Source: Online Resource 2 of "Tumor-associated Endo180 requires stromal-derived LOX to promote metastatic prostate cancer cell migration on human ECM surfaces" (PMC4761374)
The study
The authors film three human metastatic prostate cancer cell lines (PC3, VCaP, DU145) on tissue culture plastic, rat-tail type I collagen, and matrix laid down by human fibroblasts or bone osteoblasts. They compare how the cells move and test the roles of the collagen receptor Endo180 and the collagen-crosslinking enzyme LOX.

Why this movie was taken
It shows VCaP cells, a line from a lumbar vertebra metastasis, on plain plastic, the reference surface. No gene silencing or drug treatment is described for it. The view is a single greyscale transmitted-light panel with no fluorescent marker. Cells were sparsely seeded in 96-well plates, allowed to adhere, then filmed live at 37 °C. The caption gives 2 frames/h for 24 h, but this file has only 22 frames, so the real interval or duration is unsure. No clock or scale bar is visible. Identification rests on the caption and file order.

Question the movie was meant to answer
What shapes do VCaP cells take on plastic, and do they move singly or in groups?

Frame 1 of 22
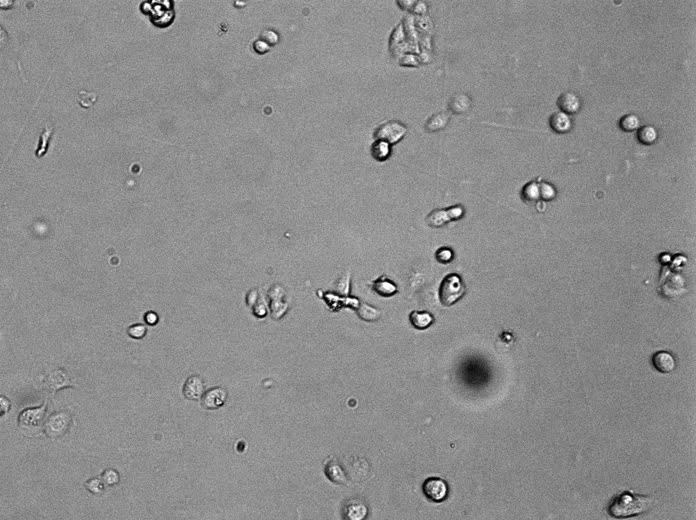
These are VCaP cells, human prostate cancer cells from a vertebral metastasis, facing the simplest surface in the study: plastic with no collagen or cell-made matrix supplied. On such a surface, cells generally grip through integrins bound to proteins adsorbed from the medium or secreted by the cells. Actin polymerisation then pushes the edge outward, while myosin contraction rounds the cell up or pulls it forward. VCaP cells are known from other work to keep epithelial features, including E-cadherin, so cell-cell adhesion may compete with spreading. The movie asks which shapes result, and whether cells travel alone or together.

At this point the population is attached unevenly and mostly poorly spread. Many cells are round and refractile, meaning they stand tall with little contact area, whereas a minority have flattened, and a few near the lower corners extend tapered protrusions. Many cells touch a neighbour, mostly in pairs, and one compact island at the upper edge has closely apposed cells. The pairs could be recent sisters, incompletely dissociated cells or cells that met after seeding; a tightly joined pair with small side blebs might be finishing division. The small dark points belong to the optics, so they are not evidence of dying cells. One frame cannot show movement, so contact does not yet mean collective migration.

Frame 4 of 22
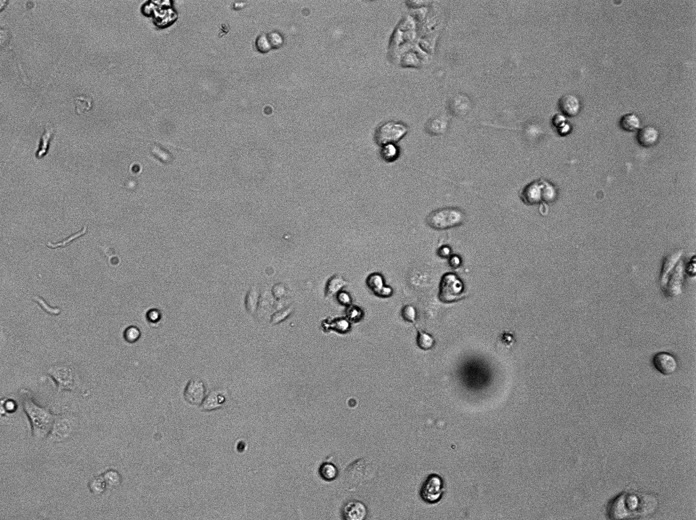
Several cells divide over this interval, so mitosis as well as weak adhesion explains the round shapes, which corrects my first reading. In the central group, an irregular cell rounds up, pinches into a dumbbell and becomes two daughters joined by a thin strand, probably the intercellular bridge left after the actomyosin ring constricts. The round cell above it, and the lower member of a pair at upper right, are each replaced by two smaller, touching round cells, most likely also by division. At least some pairs are therefore sisters. The tightly joined, blebbed pair stays together with little change, so its origin remains open.

Other cells spread. The small cluster left of centre flattens while its members stay close, and two cells at the right edge lengthen side by side, consistent with adhesion and actin-driven extension. Central cells shift and rearrange locally, but most isolated cells and pairs barely move, and no group is yet migrating together.

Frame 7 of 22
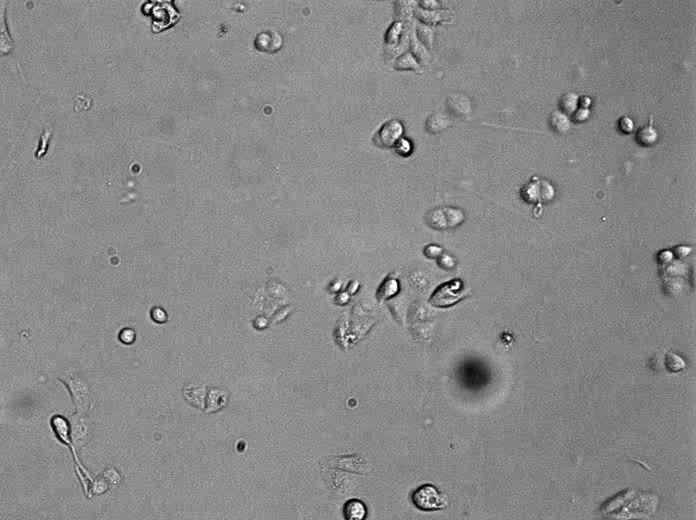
The cells are now building adhesive contact, both with the plastic and with each other. The two bridge-linked daughters in the centre flatten within one frame and stay in contact, and much of the dark cluster beside them thins into a spread patch. Division continues: a round cell above that patch becomes bilobed, then leaves several small bodies. At upper right the partner of the cell that divided earlier tightens in frame 5, and in frame 6 a bright lobed body lies beside two flatter cells. The simplest reading is that the partner divides in its turn, so by frame 7 the pair has become four cells. The lone cell near the right edge also rounds, then gives a flat cell and a small round one, again probably by division.

Several pairs compact. The upper-left pair merges into one oval outline, and the lower-left-centre pair gains a straight shared border, as E-cadherin junctions and cortical tension would probably produce.

One lower-left cell first reaches upward, then sends a long process down to a neighbouring pair; its body then rounds up, probably by myosin contraction. It explores without travelling far, and no group migrates.

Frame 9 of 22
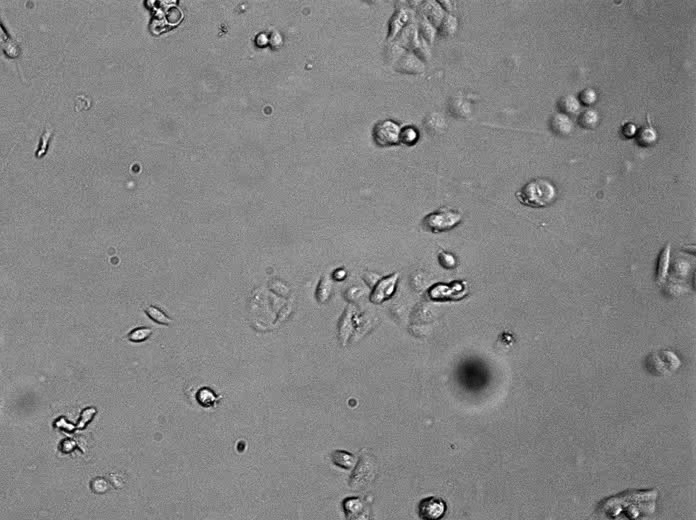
The cells are switching repeatedly between spreading and contraction, with little net travel. After frame 7, the two isolated round cells at left become spindles one after the other, probably as actin extension and new integrin adhesions spread each body along one axis. Likely daughters in the central cluster also flatten into separate neighbours, and a round cell at the rim of the left island joins its flat, rounded sheet.

Other cells let go. The lower-left cell loses its long process, and cells around it draw into bright, contorted bodies. Nearby, a spread pair gives way to a round, refractile body with short spikes, probably retraction fibres. Myosin contraction, mitotic entry or injury could each explain this.

Contact is also variable: the blebbed pair compacts into one oval, but the upper-left pair separates into two round bodies, so its earlier compaction was not stable. The upper-right quartet now consists of four smooth, similar cells, as expected if both members of the original pair divided. Groups persist, but none migrates as a unit.

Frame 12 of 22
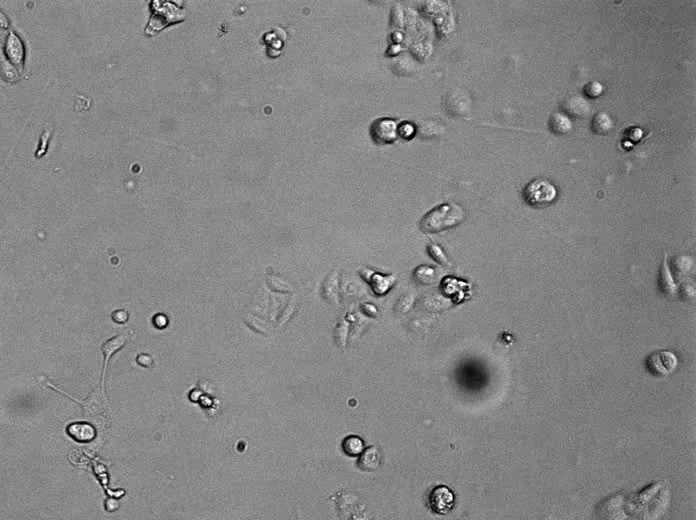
The cells continue to trade spreading for rounding, and the lower-left group shows this is reversible: its bright, contorted bodies flatten into adjoining cells, then by frame 12 bear long, thin processes beside a large round body. That weakens injury as the reason for their earlier contraction; actomyosin retraction followed by renewed adhesion fits better, with the processes probably both searching and stretched between remaining attachments.

The two left spindles also round up. One becomes a dumbbell and then a joined pair, so mitosis explains at least that retraction. Three small round cells now lie there, separated, so probable sisters need not stay together.

The bright body in the central cluster instead breaks into many blebs, suggesting apoptosis, though violent blebbing can be transient. The upper-right quartet loosens slightly, while the flat left island keeps its close borders as its cells elongate. Spread cells thus hold together better than round ones here, but no group moves as a unit.

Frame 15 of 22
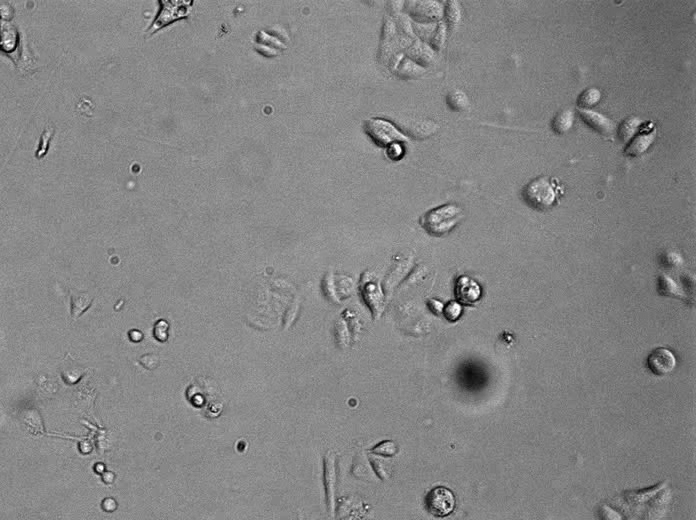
Division followed by rapid re-spreading now supplies much of the shape change. Both members of the lower-central pair appear to divide in turn: one leaves two small round bodies, then the other rounds and pinches into a dumbbell. The probable daughters become spindles within about a frame, as expected when mitotic cortical tension falls and integrin adhesions re-form. They settle apart or in touching pairs. The large round body at lower left also pinches into a dumbbell in frame 13, and a round cell in the left group becomes two touching round bodies in frame 14, so division is widespread.

The upper island flattens into a sheet of closely bordered cells, and the small cluster to its left becomes parallel, elongated neighbours. Spreading and cell-cell contact can therefore grow together, perhaps through cadherin junctions.

The blebbing central body smooths into a round cell, so my apoptosis reading now looks unlikely; transient cortical blebbing fits better.

In the upper-right quartet, three cells elongate and meet at their tips while the fourth shifts outward to join a neighbouring pair that is itself flattening. In the left group, one flat cell appears to leave its neighbours in frame 15, shifting by roughly two cell widths. Partner exchange and single departures suggest individual movements, not group migration.

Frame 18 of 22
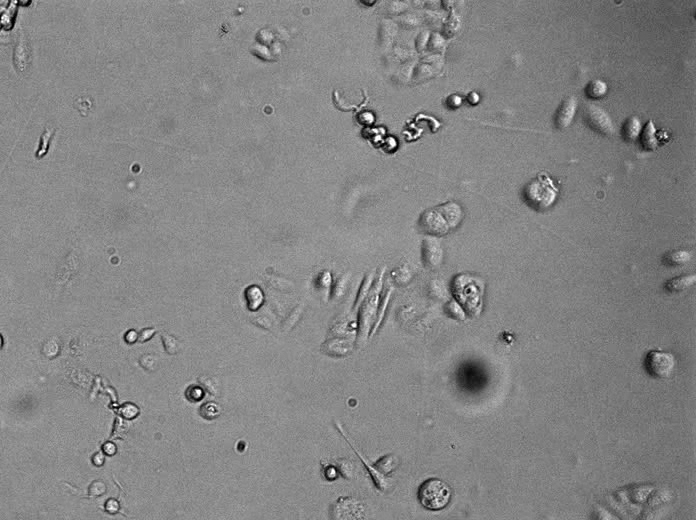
The cells keep converting between rounded and elongated shapes, but the conversion can be abrupt. The upper-central trio holds its shape through frame 17, when a curved, drifting fibre or cell fragment sticks to it, then by frame 18 is replaced by a chain of bright round bodies and a contorted, blebbed remnant. Strong actomyosin contraction must be involved; several members dying together is plausible, but the central body that blebbed earlier now flattens with its neighbours, so recovery remains possible. The isolated round cell beside the trio tightens, then gives two small, equal bodies, most likely by division.

Elsewhere adhesion grows. Central-cluster cells draw out into long parallel spindles, probably aligned by mutual contact, and the oval pair above them regains a clear shared border as a third cell appears just below, its origin unresolved. At the bottom, one cell extends a long thin process away from its partner. One left-island cell instead rounds up at the rim.

The cell that left the left group moves on alone until frame 16, then nearly stops and spreads thin. The upper-right cells shift and loosen slightly. Neighbours thus rearrange and align locally, but still no group advances together.

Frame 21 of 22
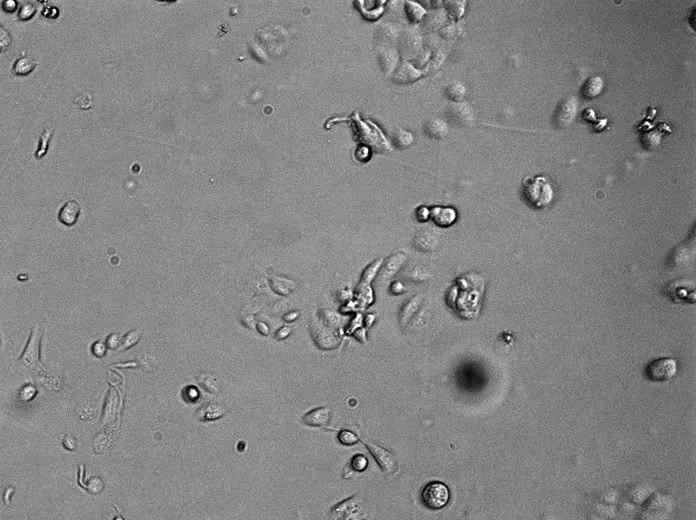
Recovery after contraction is now clear, weakening my suggestion that the upper-central trio was dying together. Its blebbed remnant resolves into two round bodies that soon flatten, fitting a blebbing division or recovery, while most of the bright chain re-spreads into a broad cell with one round neighbour. The hook on that broad cell is probably the drifting fibre that stuck to the trio in frame 17, so it is not evidence of protrusion.

The round cell on the left island divides: it stays rounded, becomes two bodies joined by a thin strand, and gives way to small flat cells, as cortical tension falls and adhesion returns. At upper right, one spindle is replaced in frame 21 by two joined bright bodies, probably another division, while cells in the neighbouring trio contort.

Contraction also overtakes contacts built earlier. The oval pair above the central cluster points outward, then becomes bright joined lobes, and the aligned spindles bunch and crumple. Actomyosin retraction is likely, with mitosis or death possible in individual cells.

At the bottom, separating cells stay linked by thin strands. The lone left cell narrows into a spindle in frame 20, and in frame 21 a rounded cell lies about four cell widths farther up. It is probably the same cell travelling alone, though a rounded cell may also have detached and drifted. No group travels together.

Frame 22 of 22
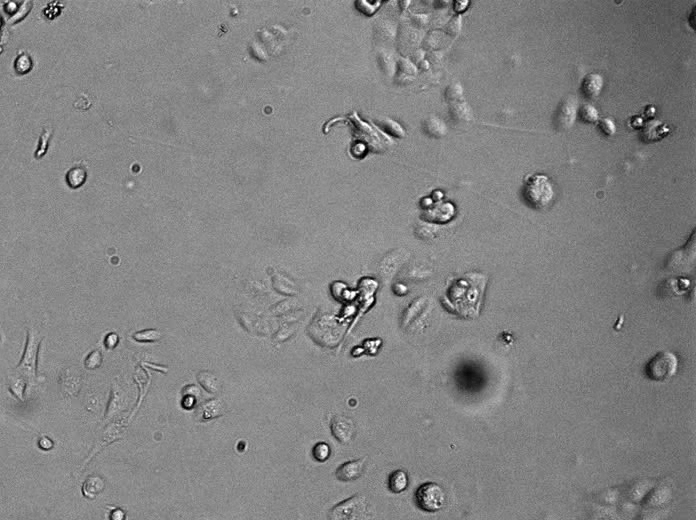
The cells end the movie as they have behaved throughout, with contraction and re-spreading side by side. On the left island, the small compact cells, including the recent daughters, flatten into a thin, closely bordered sheet. Near the upper right, the two joined bodies that replaced one spindle smooth into separate-looking ovals that still touch, which fits the end of a division better than simple recovery; the neighbouring group stays lobed. The oval pair above the central cluster also remains contracted, now topped by small round bodies that could be daughters or blebs.

The central cluster contracts further: a spindle shortens into bright, rounded lobes, leaving a long, straight process that is probably held by a remaining adhesion. A small knot of bright bodies now lies apart from it; detachment, division or death could explain this.

The bottom cells lose their thin strands and disperse, fitting bridge abscission or broken tethers, though identities are uncertain across this interval. The three small cells at left also separate, and the lone rounded cell above them shifts about two cell widths farther.

VCaP cells on plastic thus range from round to spindle-shaped to flat-sheet forms. Groups persist and rearrange, but displacement is individual and mostly short, with no coordinated group migration.

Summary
VCaP cells on plastic alternate between gripping the surface and contracting, with frequent divisions. Integrin adhesion and actin extension probably drive spreading, actomyosin tension rounding, and cadherin junctions neighbour contact. If the caption's 2 frames/h holds, the file covers about 10.5 h; if it spans 24 h, frames are about 1.1 h apart.

At frame 1 most cells were round and poorly spread, many in pairs. Divisions in the centre and upper right by frame 4 showed that some rounding was mitotic and some pairs were sisters. By frame 7 cells were flattening, several pairs had compacted and the upper-right pair had become four cells. Between frames 9 and 12 spindles rounded up, one dividing, and contorted lower-left cells re-spread with long processes. By frame 15 several more cells had divided, probable daughters had quickly re-spread and the upper island had flattened into a sheet. The upper-central trio contracted by frame 18, and much of it re-spread by frame 21. At frame 22 the left island formed a flat sheet while the central spindles had contracted.

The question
VCaP cells take mixed shapes: round cells (most common in frame 1), spindles (central cluster, frame 18), cells with long thin processes (lower left, frames 7 and 12) and flat cells in closely bordered islands (frames 18 and 22). They live both singly and in pairs or islands. Movement is individual and mostly short, with partner exchange at upper right between frames 12 and 18. The longest likely path belongs to one left-hand cell, which leaves its neighbours by frame 15 and ends about eight cell widths away at frame 22; over half of that comes in its final rounded state, when drift is possible. No group advances as a unit; the islands spread and rearrange in place.

The movie answers shape clearly and movement only partly. The interval is uncertain and long enough for cells to lose their identity between frames, so some solitary moves may be missed, and one field cannot represent the population.

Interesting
1. The island left of centre grows from about four or five cells in frame 1 to roughly twice that in frame 22 without travelling, with a division visible on it in frames 18–21. Groups may therefore arise mainly by division in place, with some joining. I am moderately sure. Mixing cells with two nuclear labels would separate clonal from assembled islands.

2. Some bodies seem to hold internal bodies or borders: the upper-right blebbed pair that becomes one outline (frames 1–12), the lone right-edge cell that splits in frame 6 and later has one outline with an internal border, and the central body, which carries a dark inclusion from frame 1 and similar internal bodies to frame 22. This could mean tight compaction, failed division, large vacuoles or one cell enclosing another (entosis). I am unsure which. Membrane and nuclear dyes with confocal imaging would tell, and a ROCK inhibitor would test entosis.

3. Divisions look frequent for VCaP, which is generally described as slow-growing. A rough hand count rises from about 55–60 cells to about 90–100, including some that enter at the edges. That implies doubling in about 13–16 h if the file lasts 10.5 h, or about 28–35 h if it lasts 24 h, so the longer span is more believable. Recent plating, a dividing subset or a mislabelled file could also contribute. My confidence is low, since overlapping cells are hard to count. Clocked nuclear tracking would measure the rate; STR profiling and androgen receptor/ERG staining would check identity.

